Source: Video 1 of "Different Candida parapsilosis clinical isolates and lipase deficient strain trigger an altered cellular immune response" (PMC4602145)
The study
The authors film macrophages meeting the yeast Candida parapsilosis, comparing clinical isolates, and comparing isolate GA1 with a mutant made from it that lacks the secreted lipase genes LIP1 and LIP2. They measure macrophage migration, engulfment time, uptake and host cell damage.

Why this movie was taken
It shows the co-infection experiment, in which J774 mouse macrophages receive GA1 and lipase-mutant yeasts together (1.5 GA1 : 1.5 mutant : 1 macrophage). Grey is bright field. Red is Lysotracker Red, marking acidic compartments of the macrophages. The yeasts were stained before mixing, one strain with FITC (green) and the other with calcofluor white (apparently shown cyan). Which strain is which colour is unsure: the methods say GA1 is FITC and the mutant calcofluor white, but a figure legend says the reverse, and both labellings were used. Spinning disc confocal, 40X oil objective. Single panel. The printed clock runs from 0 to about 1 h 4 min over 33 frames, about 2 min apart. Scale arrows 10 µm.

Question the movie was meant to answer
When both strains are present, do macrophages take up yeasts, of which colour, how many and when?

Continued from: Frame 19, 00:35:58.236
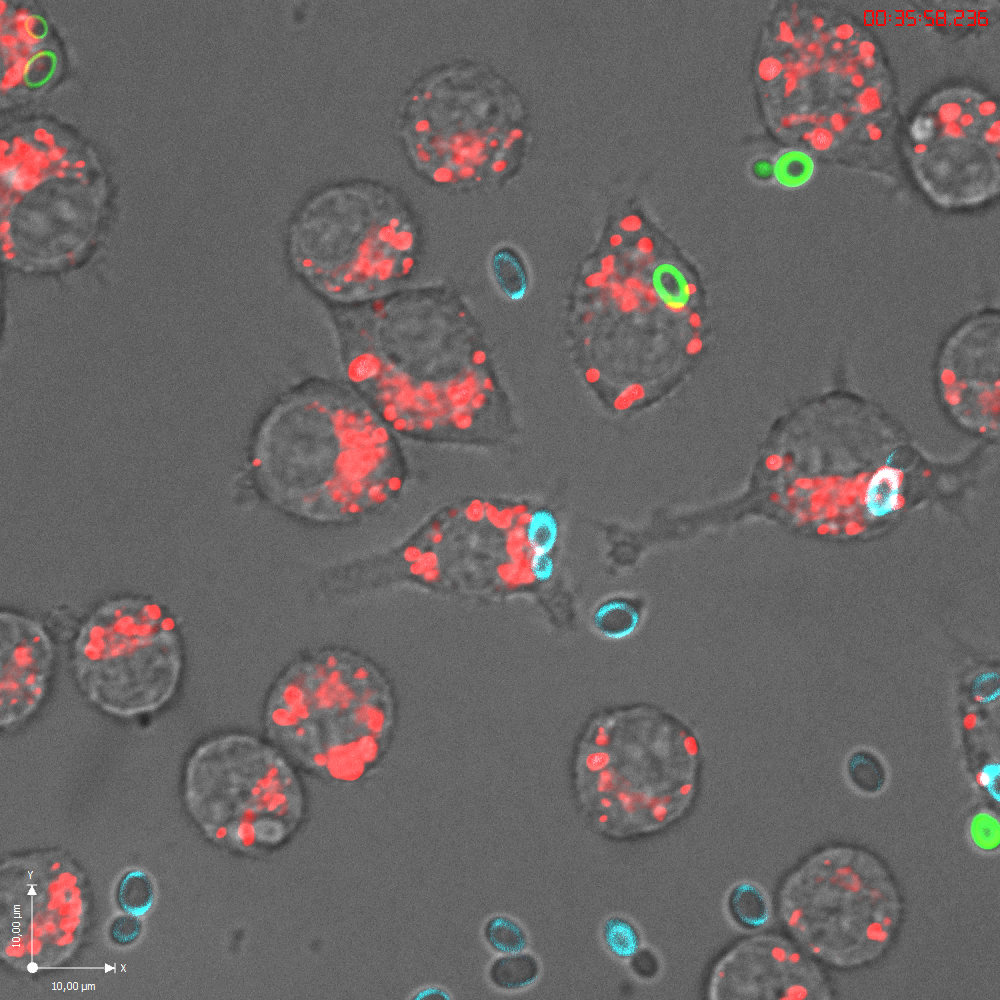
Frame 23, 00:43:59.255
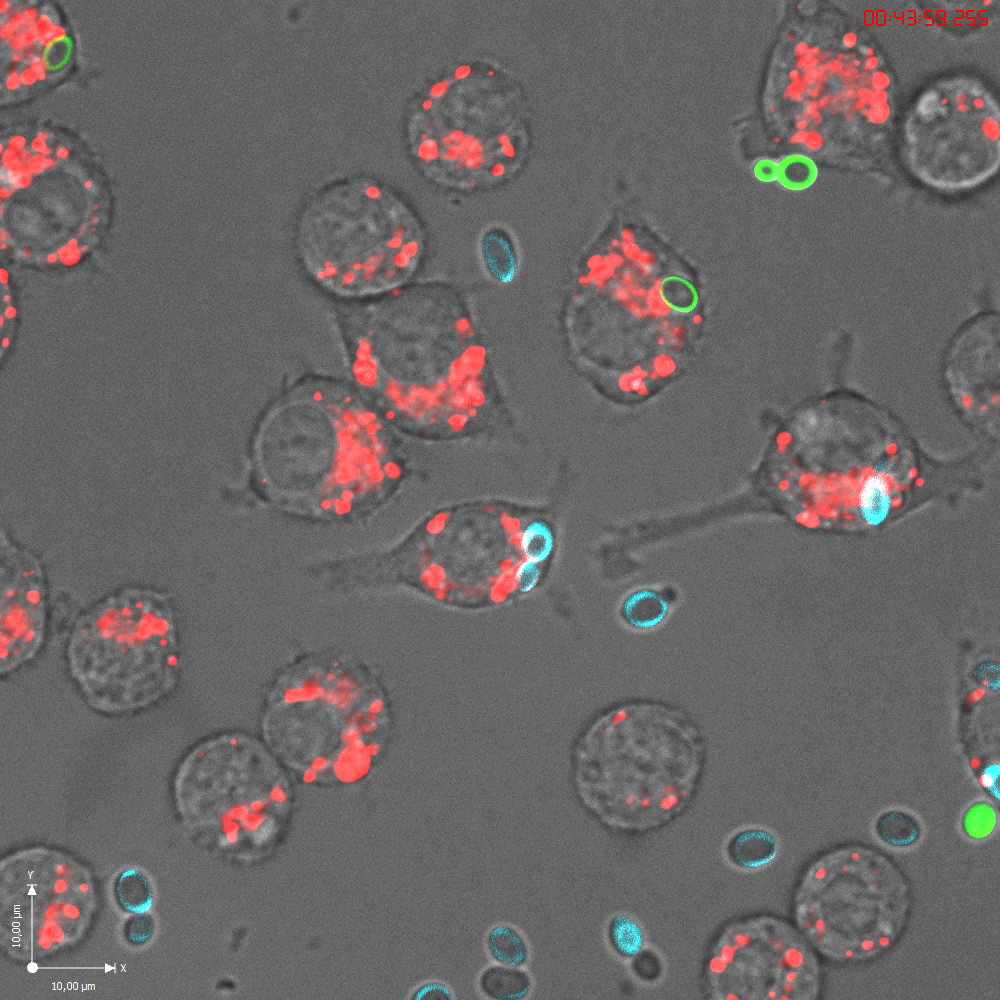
Uptake remains stalled, with brief contacts that do not mature into phagosomes. A calcofluor-stained yeast rests beside two neighbouring rounded macrophages for about four minutes, then moves away without a visible cup, so proximity alone is not enough; it probably drifted off after weak or no receptor binding. The tethered FITC-stained pair tilts over its macrophage's margin, becomes refractile and faint, then returns to the plane still outside. A ruffled sheet now spreads near the bud, so the cell is still probing. A FITC-stained yeast also passes a macrophage at the far edge and is lost from view, with no evidence of uptake.

Inside the branched macrophage, a clear, yeast-sized body comes into view at 40-44 min beside the first calcofluor-stained yeast, with acidic vesicles around it. It is probably the second yeast, engulfed at 16-20 min and since out of focus. Lysotracker on the first yeast draws back toward one pole. The small, weakly stained body at that pole is a different object: it turned with the first yeast earlier, so it is probably that yeast's bud.

The slender macrophage's pair gains Lysotracker overlap, especially at the bud, consistent with lysosomal fusion but possibly just vesicles crowding against it. The spindle-shaped macrophage's yeast turns against acidic vesicles, its wall intact. The free yeast that the slender macrophage failed to hold now carries an unstained bud about 1 µm across.

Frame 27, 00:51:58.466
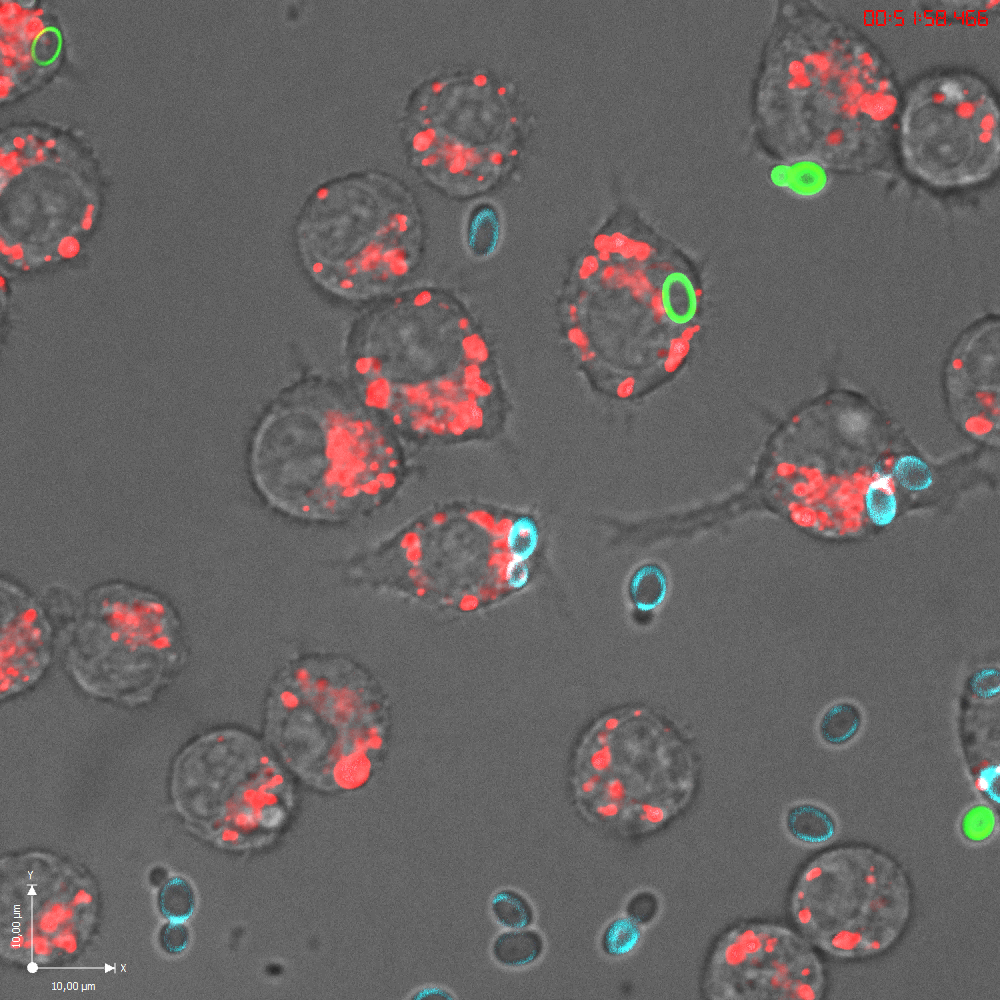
Intake stays stalled, and the branched macrophage shows that it holds two yeasts. Its second body sharpens into a calcofluor-stained ring at the base of the front process, about 5 µm from the first and at least its size. This is most likely the yeast it engulfed at 16-20 min, now turned or lifted into the plane; the small, weakly stained body at the first yeast's pole lies between them. Lysotracker concentrates where the two yeasts face each other and hardly touches the newcomer. Its overlap with calcofluor has fallen from about half at 44 min to about a quarter, partly because the newcomer adds bare wall, so acidic vesicles have backed away or moved out of the plane rather than closing round the yeast.

The slender macrophage briefly sends out forked front processes around 46-48 minutes, then withdraws them while its tail shortens, so it is remodelling with little net travel. It keeps its pair, with Lysotracker still against the bud.

The tethered FITC-stained pair remains outside, and the sheet beside it has gone. Another calcofluor-stained yeast touches a rounded macrophage at about 50 minutes, then comes away within two minutes, again without a visible cup. The free budding yeast's unstained bud has grown to about 1.5 µm.

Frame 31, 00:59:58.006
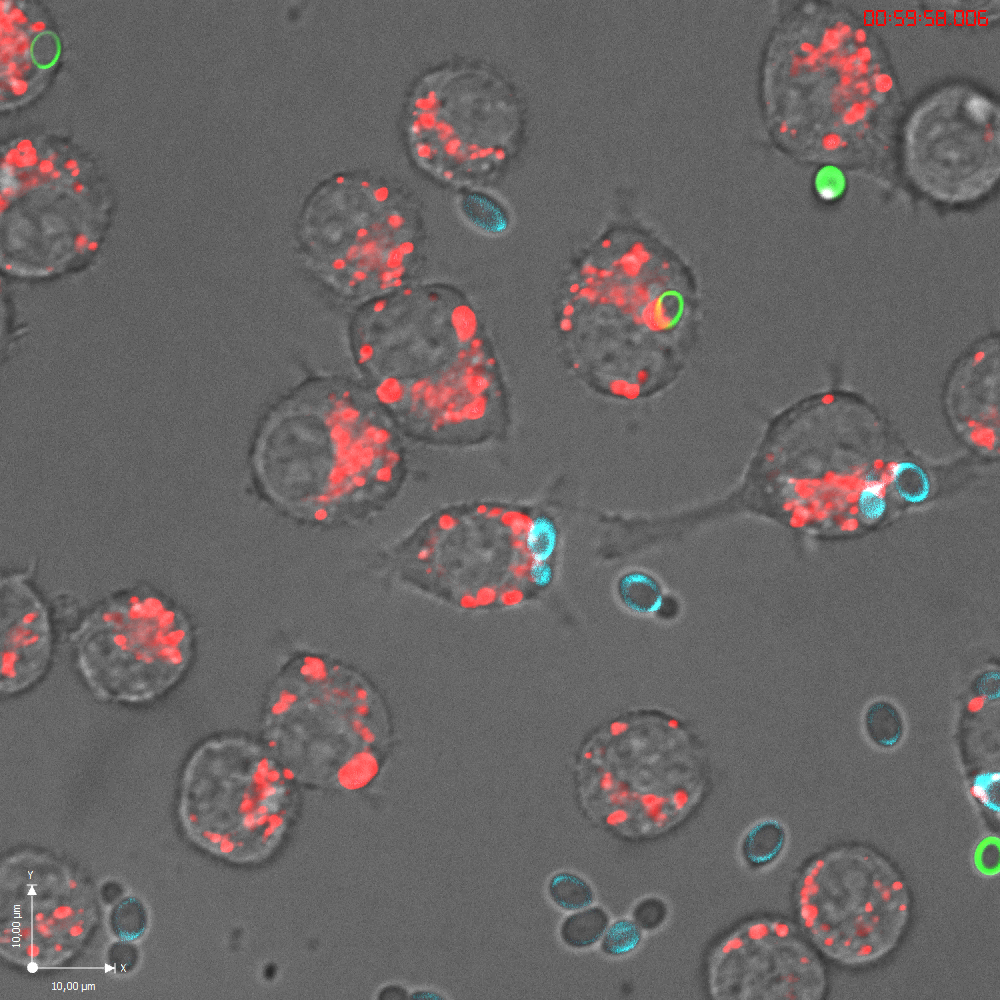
The once spindle-shaped macrophage, now rounder, brings acidic compartments onto its FITC-stained yeast. At 52-54 minutes vesicles only neighbour it; from about 56 to 60 Lysotracker builds along the wall facing the main vesicle cluster, ending as a swollen body overlapping about half the yeast. This stepwise, one-sided gain is this phagosome's best evidence for lysosome docking or fusion, although a large lysosome lying above or below could look alike.

The slender macrophage shows the opposite: Lysotracker overlap at its calcofluor-stained bud fades, so I now favour passing vesicles over stable fusion there. The branched macrophage keeps both calcofluor-stained bodies, with acidic vesicles now close to the second.

Still no new uptake is clear. A calcofluor-stained yeast tumbles nearby, then by 60 minutes touches a rounded macrophage end-on, without a visible cup. The tethered FITC-stained mother stays outside while her bud tips out of focus, and the FITC-stained yeast at the opposite edge shifts about 4 µm outward.

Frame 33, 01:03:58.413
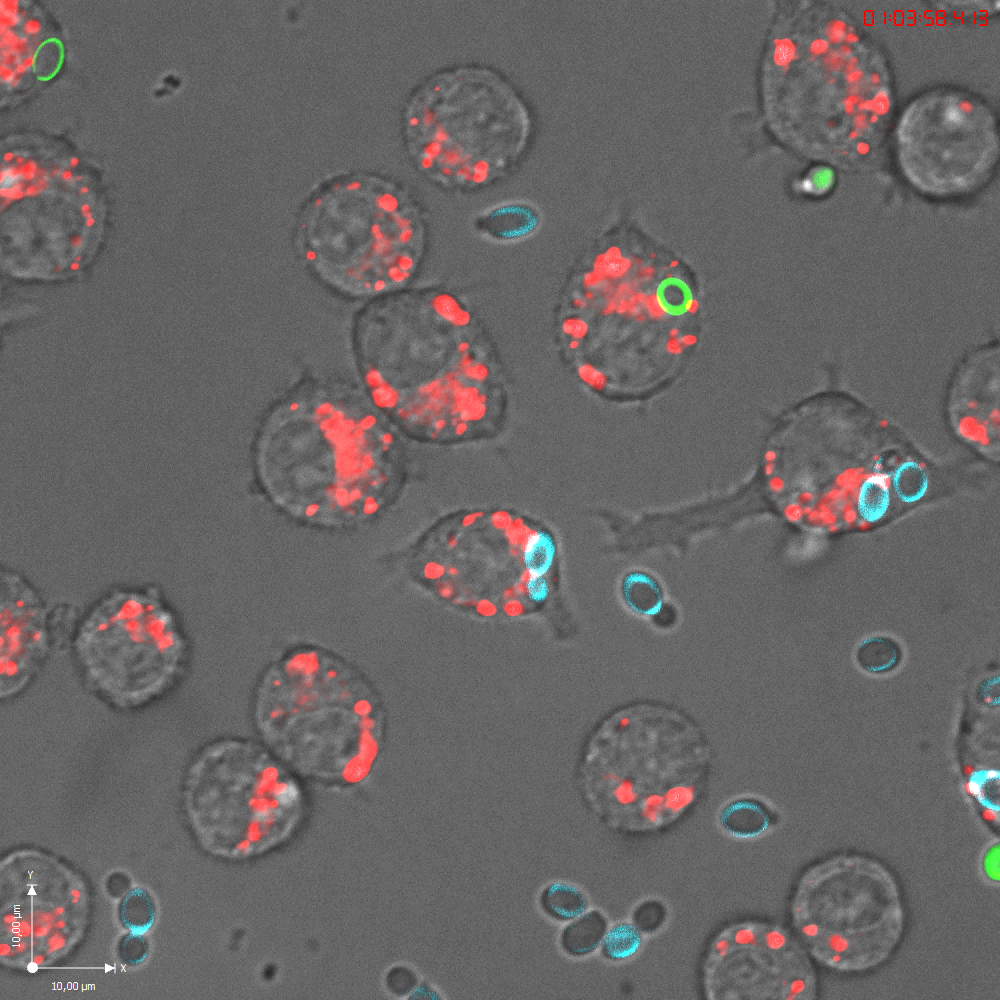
The formerly spindle-shaped macrophage fails to keep its acidic compartment on its FITC-stained yeast. The swollen Lysotracker body is gone from the ring within two minutes, and by the end only a small acidic vesicle touches its margin-facing side. The yeast also turns end-on, so I now favour a passing lysosome, or one above or below, over stable fusion. The branched macrophage ends with two full-sized calcofluor-stained yeasts, most likely taken up separately, and a small, weakly stained body between them; Lysotracker fills part of the gap but rings neither. The slender macrophage extends a blunt front lobe, touching no yeast.

Free yeasts keep growing: the calcofluor-stained yeast that touched a rounded macrophage swings away with a small, weakly stained bud, and the budding yeast near the slender macrophage carries a dark daughter about 1.7 µm across. The tethered FITC-stained pair stays outside after almost fifty minutes. All visible uptake was thus complete by about 20 min, sparse and of both stains, while later contacts failed; these few events cannot rank the strains.

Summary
J774 macrophages bind *C. parapsilosis* walls through surface receptors, enclose the yeast by actin-driven protrusion, and mature the phagosome with acidic vesicles, as known from other work. Here uptake had begun before the clock started: at 0 min, FITC-stained yeasts lie within two macrophages and faint calcofluor-stained bodies within another. A field-edge macrophage already touching a FITC-stained mother-bud pair enclosed both cells by 2 min. The branched macrophage closed round a calcofluor-stained yeast by 4 min, then cupped and took in a second yeast between 14 and 20 min. A macrophage at the opposite edge apparently took in a calcofluor-stained yeast by 18-20 min.

After 20 min I saw no clear new capture. Macrophages kept extending sheets and processes, but several contacts ended within minutes, and one FITC-stained pair stayed at a macrophage's margin, outside, from 16 min to the end. Lysotracker bordered parts of several ingested yeasts, most strongly in the branched macrophage at 22-32 min, then receded. No macrophage visibly lysed and no yeast was visibly destroyed.

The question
The movie answers partly. Macrophages take up both stains, but I could not see one macrophage clearly holding both. Apparent hosts are three with FITC-stained yeast (two singles, one pair) and three with calcofluor-stained yeast (a mother-bud pair, two separate yeasts, two bodies): about four bodies against six, counting clear buds. Engulfment or its completion is visible once for FITC (the pair, 0-2 min) and apparently three times for calcofluor (by 4 min, by 20 min and by 18-20 min), the second of these identified by a faint wall signal on entry and a clear ring at 52 min. The 30 and 64 min frames show most hosts, although focus hides some yeasts. Free calcofluor-stained yeasts outnumber FITC-stained ones, and the dye assignment is uncertain, so no strain preference can be concluded.

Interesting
1. A macrophage tethers a budding pair for about 48 min, repeatedly spreading sheets without enclosing it, although another macrophage encloses a similar pair within two minutes of the first frame and live *C. parapsilosis* takes 6.2 min on average in J774.1 cells (PMC4238376). Receptor binding may be insufficient to trigger cup closure, or that cell may be less competent. The stall is clear, its cause a guess. Image actin, block dectin-1 or mannose receptors, and present the same yeast to different cells.

2. Acidic contact is one-sided and passing. In the branched macrophage Lysotracker overlaps about 70% of the calcofluor signal at 22-32 min but about a quarter from 52 min, and no complete rim is clear. The field-edge pair's FITC, a dye sensitive to pH around its pKa of 6.4 (PMC3220666), is about threefold lower at 20 min than at 0, with both rings in the plane, which may report acidification; but the spindle-shaped macrophage's yeast swings in brightness with focus. Confidence is low to moderate. Test with z-stacks, LAMP1-GFP and ratiometric pH labels.

3. One free calcofluor-stained yeast, followed throughout, starts an unstained bud at 32-36 min, whose dark core grows from about 1.0 µm at 44 min to 1.7 µm by 56 min. The branched macrophage's first yeast carries a small, weakly stained body at one pole, probably a bud, so restraint of budding inside phagosomes cannot be claimed; this species can bud inside J774.1 cells (PMC4238376). Confidence is high for free growth. Track both populations for longer with an outside-only counterstain and bud counts.

